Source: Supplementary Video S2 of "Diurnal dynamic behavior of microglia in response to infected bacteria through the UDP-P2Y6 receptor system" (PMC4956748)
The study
The authors use two-photon microscopy through a cranial window over the somatosensory cortex of anaesthetised adult mice, inject substances or bacteria locally, and compare how microglial processes behave at different times of day.

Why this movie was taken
It is one of a set comparing local injection of ATP or of the bacterium Porphyromonas gingivalis at two times, ZT2 (light, sleeping phase) and ZT14 (dark, waking phase). This one should be 10 mM ATP at ZT14. The mice are CX3CR1+/GFP, so microglia are green. Injection is through a glass capillary (tip 3–6 µm) 50–100 µm deep; the red is probably rhodamine-dextran in the capillary, although the paper states this dye only for the bacterial solutions. Single panel; each frame is a z-projection of planes 1 µm apart, from 15 µm above to 15 µm below the tip. Stacks were taken every 5 min for 40 min, matching the 9 frames. No clock or scale bar is visible.

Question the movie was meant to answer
What do microglial processes around the capillary tip do over 40 min after ATP injection in the dark phase?

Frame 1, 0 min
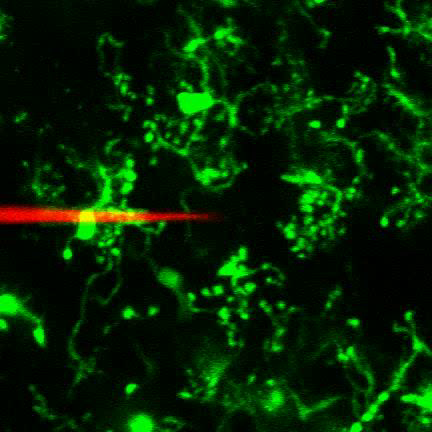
Microglia, the brain's resident immune cells, tile this patch of somatosensory cortex. GFP made from the CX3CR1 locus fills their cell bodies and branches, while the neurons, astrocytes and vessels between them stay unlabelled. In healthy cortex, microglia keep their cell bodies in place and constantly extend and retract fine processes. ATP leaking from damaged cells signals injury: in other work, P2Y12 receptors sense it and processes grow up the gradient through actin remodelling, within minutes and usually without the cell migrating. Here the capillary supplies ATP as an artificial point source, testing how strongly that response runs early in the waking phase.

At this first time point the processes have not converged. The tissue just beyond the tip is almost empty of GFP, with only a faint strand crossing the shaft behind it, and microglial branches and clusters of endings surround this gap. Yet the cells are not simply at rest: many branches near the tip end in swollen bulbs, especially in the clusters ahead of and below it, where no cell body is visible, whereas more distant cells keep more slender arbors. In other work ATP makes processes extend with bulbous tips through P2Y12 [PMC7769883], so these cells have probably already sensed the injection, the puncture, or both; without a pre-insertion frame I can't separate them. One microglial body overlaps the shaft, though projection cannot prove contact.

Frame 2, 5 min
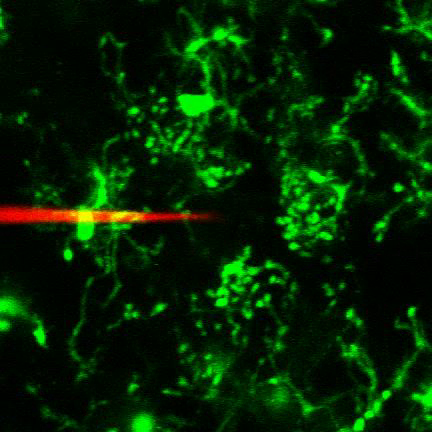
Microglia nearest the ATP source are now polarising: they concentrate their processes on the side facing the tip while the cell bodies that can be tracked stay put. The cluster of endings ahead of the capillary, whose parent cell body is not visible, shows this best. Its loose bulbs have become a denser, broader front bordering the gap, with more of them on the near side. Below the tip, scattered bulbs have drawn in around the bright mass there, whose foremost branch still points toward the source. The upper cell has not redeployed as a whole: its thick branches facing away from the gap persist, while a finer side branch has faded and some bulbs at the edge of its territory have gone, which retraction or a move out of the imaged depth could explain. The near-side gathering fits P2Y12-driven chemotaxis, but receptor activity is not shown.

The response is still early, since the tissue just beyond the tip remains almost empty. A rounded, tailed GFP-positive body below the shaft has disappeared. It may have left the imaged volume; a mobile monocyte, which also expresses CX3CR1, is another possibility.

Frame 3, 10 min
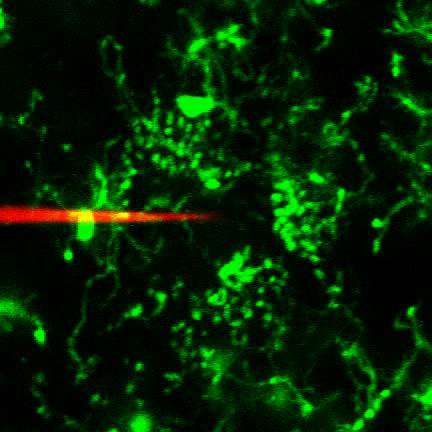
The microglia are building a front around the ATP source, mainly by gathering processes on the near side rather than advancing far. Ahead of the capillary, bulbous endings have packed into a thick band along the gap while the branches behind it have thinned and a long rear branch has become beaded. Its leading edge has moved only slightly closer, so branches are probably catching up behind it as actin-rich tips are stabilised there. The upper cell has joined in: many separate bulbs now fill the space between its stationary body and the shaft.

Below the tip, the compact mass itself has changed little, but more bulbs have appeared around and behind it, so processes from this side are being recruited before they condense. Small ring-shaped openings in the mass are perhaps processes curling around unlabelled tissue; uptake cannot be inferred. Without a clear soma, the mass may be converging endings from one or more cells.

The near-tip tissue remains almost empty. Very high ATP there might blunt directional sensing, though the processes may simply not have arrived.

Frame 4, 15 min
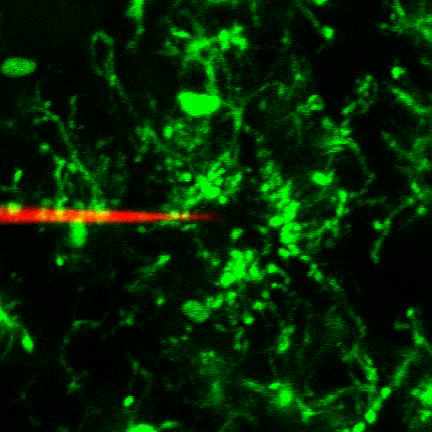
The microglia appear to have moved from gathering to advancing, and their processes are closing in on the ATP source from several sides. The upper cell changes most: many of the bulbs spread between its body and the shaft are gone, and a dense cluster with finger-like endings now lies just above the tip. Its body has stayed close to its earlier position, so this is not migration. The speed of the change is less certain, because branches far from the tip, especially on the capillary side, are exchanged for others in the same interval; the imaged depth has probably shifted, revealing some endings and hiding others. Ahead of the capillary, where the tissue changed less, the front has condensed into a narrower, brighter band that has edged closer, which makes real advance there likely. Below the tip, an isolated bulb lies ahead of the main mass. Together they form a broken ring around a smaller gap.

The ring-shaped openings below the tip have closed or gone, weakening my suggestion that processes were curling around tissue. A rounded body has appeared behind the mass below the tip, and an oval one far from the tip, above the rear shaft. Either could be a cell body brought in by the depth change or a mobile CX3CR1-expressing cell, so I wouldn't call it cell arrival.

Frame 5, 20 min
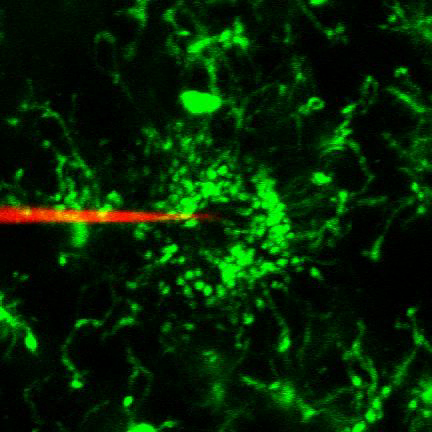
The microglia are now closing their ring around the ATP source, and the first processes are entering the tissue just beyond the tip. The front ahead of the capillary has moved inward as a nearly continuous arc, linked by a string of bulbs to the mass below the tip. Small endings project from it into the gap, while thin strands fan out behind, as expected if processes elongate from cells farther out. The upper cell's body hasn't moved, but the endings above the tip have spread and now reach the shaft, with fainter bulbs strung out between them and the body. Tissue far from the tip looks much as it did 5 min earlier, so this advance is unlikely to come from a change of depth.

New bulbs also dot the tissue below and behind the tip, so recruitment is widening as well as advancing. The rounded body there is no longer visible; its fate is unclear. ATP may be diluting while ectonucleotidases convert it to ADP, P2Y12's preferred ligand, letting processes advance nearer the source, but neither is measured here.

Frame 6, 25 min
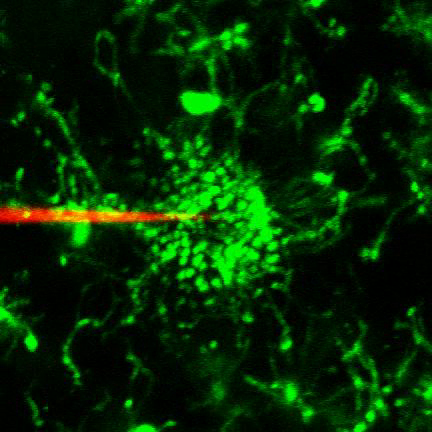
The microglial processes are now filling the tissue around the ATP source, and the ring is collapsing into a dense mass centred on the tip. The front ahead of the capillary has moved inward as a bright arc, and endings from above and below now occupy most of the former gap, leaving only a small sparse patch beside the tip. Below the shaft, scattered bulbs have given way to a crowd of larger round and elongated endings, while the outer tissue has fewer bulbs. The widening I described at 20 min was therefore probably endings on their way in.

The upper cell's body is still fixed, and strands fan back from the front toward branches farther out, so processes rather than cells are making this mass. Crowding should increase as tips converge on a smaller area. In other work, converged processes can shield small injuries [PMC7290360]; barrier function isn't tested here. The continued advance favours late arrival over blunted sensing, though falling ATP could look the same.

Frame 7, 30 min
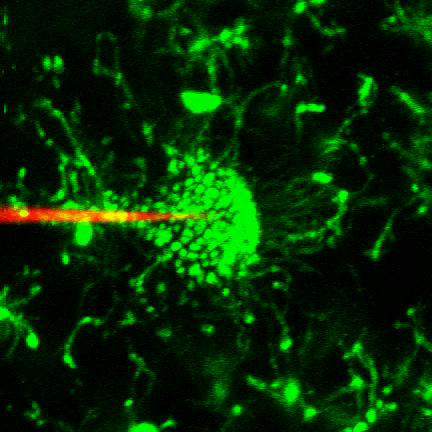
The microglial processes have closed the last sparse patch beside the tip, and the front is compacting into a dense cap around the ATP source. Ahead of the capillary, the cap's outer edge has moved inward and become smooth as straggling bulbs outside it joined the mass or disappeared. Thin strands still fan back from it to outlying branches, while the upper cell's body stays fixed. Cytoplasm is probably being pushed into the advancing tips, leaving slender shafts behind. Saturated GFP hides the boundaries between endings, so this needn't mean membrane fusion, and this projection can't distinguish a hollow shell from a solid plug.

The cap is lopsided: endings beside the shaft remain separate bulbs, with dark gaps between them. Perhaps ATP leaves mainly forward, or more processes were available ahead. Continued inward movement suggests that an attractive cue persists, from the capillary or from responding cells. A second, weaker gathering has begun farther back, where more bulbs now line the rear shaft near the cell overlapping it; this glass or damaged tissue may be attracting processes of its own.

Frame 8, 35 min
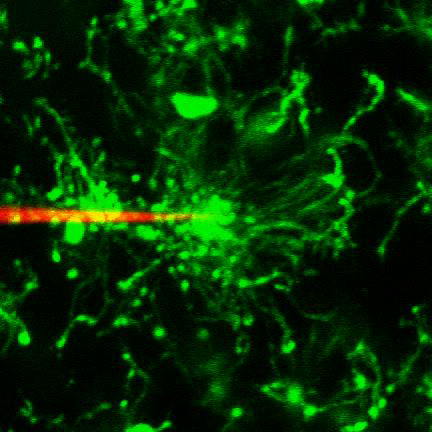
The microglial processes now appear concentrated on the capillary opening itself: the broad cap has given way to an irregular clump around the tip with about half its area. Long, curved strands from branches ahead now run toward the tip through tissue the cap occupied at 30 min. This fits real inward movement, with slender shafts trailing behind advancing tips, probably still drawn by a purinergic cue. The size of the step is uncertain, however, because branches far from the tip also change across the field, and thick branches not seen before appear ahead of the capillary. The imaged depth has probably shifted, so part of the cap may simply have left the imaged volume; other endings may have packed together in depth or retracted. The clump is now centred on the tip, so the earlier lopsidedness may have reflected staggered arrival, although the depth change weakens that argument too.

The bulbs along the rear shaft have become a dense cluster. Gathering had already begun there, so recruitment to a leak or damage is likely, even if the new depth exaggerates it. The upper cell's body shifts slightly, as do neighbouring structures, so I see no migration.

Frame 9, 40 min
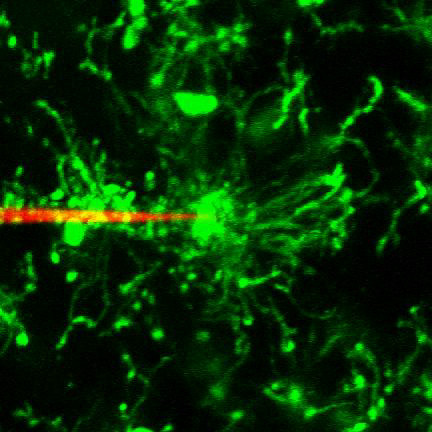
The microglial response is settling into a compact focus at the ATP source, with less change than in the preceding interval. The clump of processes still surrounds the capillary opening and has narrowed along the shaft by roughly a third, while the large endings just behind and below it have shrunk or given way to smaller ones. Branches far from the tip barely change, so a depth shift is an unlikely cause: some of these endings probably joined the clump and others may have retracted. Slender shafts still fan in from branches ahead, and similar strands are now clearer below the tip, so distant arbors probably remain connected to the focus. The slowdown may mean that most endings have arrived, or that the purinergic gradient is weakening.

The rear-shaft cluster is still growing, with more distinct bulbs and new ones farther back along the glass. With the imaged depth steady this is probably real recruitment, so processes are still being drawn in there while the tip response tightens. The upper cell's body has stayed close to its place throughout: over 40 min, convergence is mainly by processes, not migrating cells. Without a ZT2 or vehicle comparison, this movie alone cannot show a time-of-day effect or separate ATP from puncture injury.

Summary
Microglia survey cortex with motile processes. In other work, ATP released by damaged cells guides these processes through P2Y12 and actin remodelling. Here the capillary acts as an artificial injury point. At 0 min the surrounding microglia already carried bulbous endings, but the tissue just beyond the tip was almost empty of GFP. By 5–10 min endings had gathered into a dense front on the side facing the tip, with little advance. From 15 to 20 min groups from several sides closed into a nearly continuous ring, and the first endings entered the gap. By 25–30 min they had filled it and formed a dense cap, trailing slender shafts. At 35 min a clump with about half the cap's area surrounded the opening, and it tightened further by 40 min. A second cluster built up along the rear shaft from 30 min. The imaged depth probably shifted at 10–15 and 30–35 min, so the size of those two steps is uncertain. The upper cell's body stayed close to its place throughout, so convergence came mainly from processes extending, with probable redistribution of membrane and cytoplasm toward their tips. Receptor activity and ATP concentration were not measured.

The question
Microglial processes near the tip polarise toward it, advance from several sides and fill the tissue around the capillary opening by 30 min, without visible migration of the trackable cell bodies. The movie answers this descriptive question clearly: 0 min shows the empty gap, 10 min the gathered front, 20 min the ring, 30 min the cap and 40 min the compact focus. The advance from 15 to 30 min, seen while distant tissue stayed constant, is the firmest part. Whether the smaller final clump reflects packing, retraction or a depth change is only partly resolved. The movie does not show that ATP alone is the cause, because there is no vehicle control. In a companion recording, probably ATP at ZT2, endings already crowd the tip by 15 min; in another, probably a bacterial injection, only a few gather on the shaft and tip. Inserting a capillary therefore need not drive a response this large, but single recordings cannot establish a time-of-day effect.

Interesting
The endings advance as a coordinated front, smooth-edged by 30 min, although they come from separate branches and probably several cells. They may share one gradient, or responding microglia or astrocytes may relay it by releasing ATP. The front is clear; a relay is speculative. ATP-sensor imaging with blocked release, alongside sparse multicolour microglial labelling, could test this.

The broad cap gives way to a small clump between 30 and 35 min, just when the surrounding tissue also changes. Strands aligned toward the tip and further tightening by 40 min, at steady depth, favour real compaction, but a depth shift may account for much of the step. Some endings may also retract as ATP becomes adenosine, which in inflamed tissue drives retraction through A2A receptors [PMC7290360]. Faster, unsaturated imaging over a larger depth, with an A2A antagonist, would help.

A separate cluster builds along the rear shaft, near the cell overlapping it, from 30 min and is still growing at 40 min while the tip response compacts. This could be a slower reaction to the glass or damaged tissue, or to leakage. I am fairly sure it is real, since it grows in intervals when distant tissue hardly changes. Vehicle-filled and sealed capillaries would separate these.

